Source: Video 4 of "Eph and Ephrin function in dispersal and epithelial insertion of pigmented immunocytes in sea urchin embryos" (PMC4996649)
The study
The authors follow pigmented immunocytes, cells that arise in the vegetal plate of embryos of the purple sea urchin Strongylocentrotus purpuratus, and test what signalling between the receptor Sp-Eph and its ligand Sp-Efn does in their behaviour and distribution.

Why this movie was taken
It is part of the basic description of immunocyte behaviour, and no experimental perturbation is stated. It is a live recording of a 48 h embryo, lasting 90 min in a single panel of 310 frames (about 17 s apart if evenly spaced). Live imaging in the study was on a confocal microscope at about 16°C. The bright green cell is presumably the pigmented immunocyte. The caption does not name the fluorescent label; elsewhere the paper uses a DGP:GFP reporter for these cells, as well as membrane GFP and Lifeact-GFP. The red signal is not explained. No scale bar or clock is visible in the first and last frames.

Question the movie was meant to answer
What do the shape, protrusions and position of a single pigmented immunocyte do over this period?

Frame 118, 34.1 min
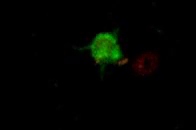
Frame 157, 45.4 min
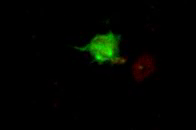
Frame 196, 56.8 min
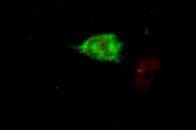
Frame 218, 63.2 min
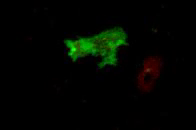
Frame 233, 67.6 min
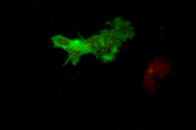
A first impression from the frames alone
A thin process that lasts over half an hour later becomes the route of the main arm. In the frames, a thin process grows out at about 28 min and remains through 56 min while other spikes vanish within minutes. From about 53 min its base widens to a cone, and by 59-63 min cell body fills along it while the tip hardly advances. Inference: an anchored process may select the spreading direction long before the cell commits. This is selective, since most threads withdraw. The side had also carried an earlier projection, lost by about 21 min, which could mean a persistent cortical or external cue at that position.

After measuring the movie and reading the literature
Lasting thread thickens into a settling cell's arm
In one sea urchin immune cell, a thin thread that lasted about half an hour was filled from its base and became one of the cell's first two arms, but the other arm had no such thread and this single recording cannot tell whether the thread chose the direction.

The movie shows a round, spiky pigmented immunocyte that later flattens into a branched cell. The first reader noticed a thread on its left side that outlasts other spikes and becomes an arm. This is one event in one cell.

The tests that would show the thread chooses the direction (many cells, depth and adhesion data, cutting the thread) cannot be run here. Within this cell the count is 1 of 2 first arms, or 1 of 3 with a later one.

The thread itself is real. It shows faintly at 29-30 min and is traced without a break from 32 to 62 min, reaching 22 px beyond the median cell radius. No other protrusion before spreading lasted as long or reached as far. From about 50 min its base tapers, and the broad part advances along it at about 1.7 px per minute until cell body occupies it at about 62 min. Body brightness is steady when the thread appears, so focus does not explain it.

Several measurements went against the first reading. One other spike lasted about 14 min and gave no arm; weaker ones recurred at fixed sites for up to 17-19 min. The thread's visible tip fell back by about 7 px at 45-47 min and regrew. The apparent halt of the tip at 51-62 min sits at pixel column 64, with almost nothing to its left. That may be a compression-block edge, so the halt cannot serve as evidence of anchorage. The cell spread in two directions at once, and the right lobe had no long thread when it began, although a shorter spike near that angle had shrunk about 20 min earlier. A lower-left arm followed with only short spikes before it. Arms occupied about one third of the circumference, so a chance match in direction is not unlikely. The neighbouring red cell lengthened over the same period, which fits a shared change in surroundings.

On the other side, the left arm swelled along the thread itself, and that side had already been active at 9-15 min. A favoured side that stabilises first a thread and then an arm explains this as well as a causal thread does. Cause and mechanism are untested.

None of five other movies gives a clear repeat or a fair test.

The source paper reports the change to dendritic form, describing lamellipodia that then project filopodia; the passages searched do not mention the thread, and Figs 1, 3 and 4 give fixed cells and end-state counts. The nearest opened paper shows filopodia giving stable branches in neurons. What is left is one example in a new cell type.

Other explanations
1. The lasting thread itself selects the arm direction (first reader's reading): about 0.15. For: the arm fills the thread itself. Against: 1 of 2 first arms only; the opposite lobe and third arm had no long-lived thread at their start; the thread retracted about 7 px midway, so lasting anchorage is not shown; no intervention.
2. Coincidence within a whole-cell spread: about 0.15. At 66.7 min arms occupy 8 of 24 angular bins, so a random direction falls on an arm about one time in three. Against: the arm swells along the actual thread, not merely near it.
3. Geometry: the cell flattens into a confined plane between ectodermal cells and the thread is the part that entered that plane first: about 0.1. For: green area above threshold goes from 1039 px at 57 min to 3164 at 87 min, and the red neighbour lengthens over the same time (major axis 38.7 to 67.8 px). Untested: no z data.
4. Artefact of focus, drift or codec for the process itself: under 0.03. It is bright, connected and seen in about 100 frames. Background specks move up to about 7 px over the movie and not together. The codec affects only the apparent tip stop.

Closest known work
Nearest opened: PMC8714070. In cultured hippocampal neurons, branches starting from thin filopodia persist much longer than those from lamellipodia, and many filopodia are invaded by lamellipodia just before branch elongation. Same: thin process filled and turned into an arm. Differs: neurons, on a shaft, large n, and lifetime of the resulting branch rather than of its precursor. What is left as new: one example in an inserting sea urchin immunocyte.
PMC4996649 (opened): same cell and movie; reports the sphere-to-dendritic change, not the thread-to-arm succession.
PMC4397908 (opened): zebrafish germ cells facing a chemokine extend oriented filopodia before they polarise and migrate. Differs: many dynamic filopodia, bleb-driven migration, known cue.
PMC2910478 (opened): filopodia link protrusion and contraction; no thread-to-arm filling.
PMC3791455 (abstract only): macrophage filopodia hold a bacterium long enough to induce a local lamellipodium; bacterial target.
PMC4167701 (abstract only): filopodium adhesions mature only if the nearby lamellipodium acts locally; cultured fibroblasts.

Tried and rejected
Focus or brightness creating the thread: rejected, body intensity changes little over its appearance. Duplicate or spliced frames: none seen. Drift correction with stationary specks: two specks moved differently, so not applied. Tip immobility as proof of anchorage: rejected because of possible clipping at x=64 and the midway retraction. Repeat in Video 1: suggestive only, not counted. A width count at threshold 40 in a check returned zeros (x range beyond the arm at that time) and was replaced in checks. Not run because the material does not allow it: lifetime against arm direction in many cells, z position of the tip, adhesion marker, cutting the thread.

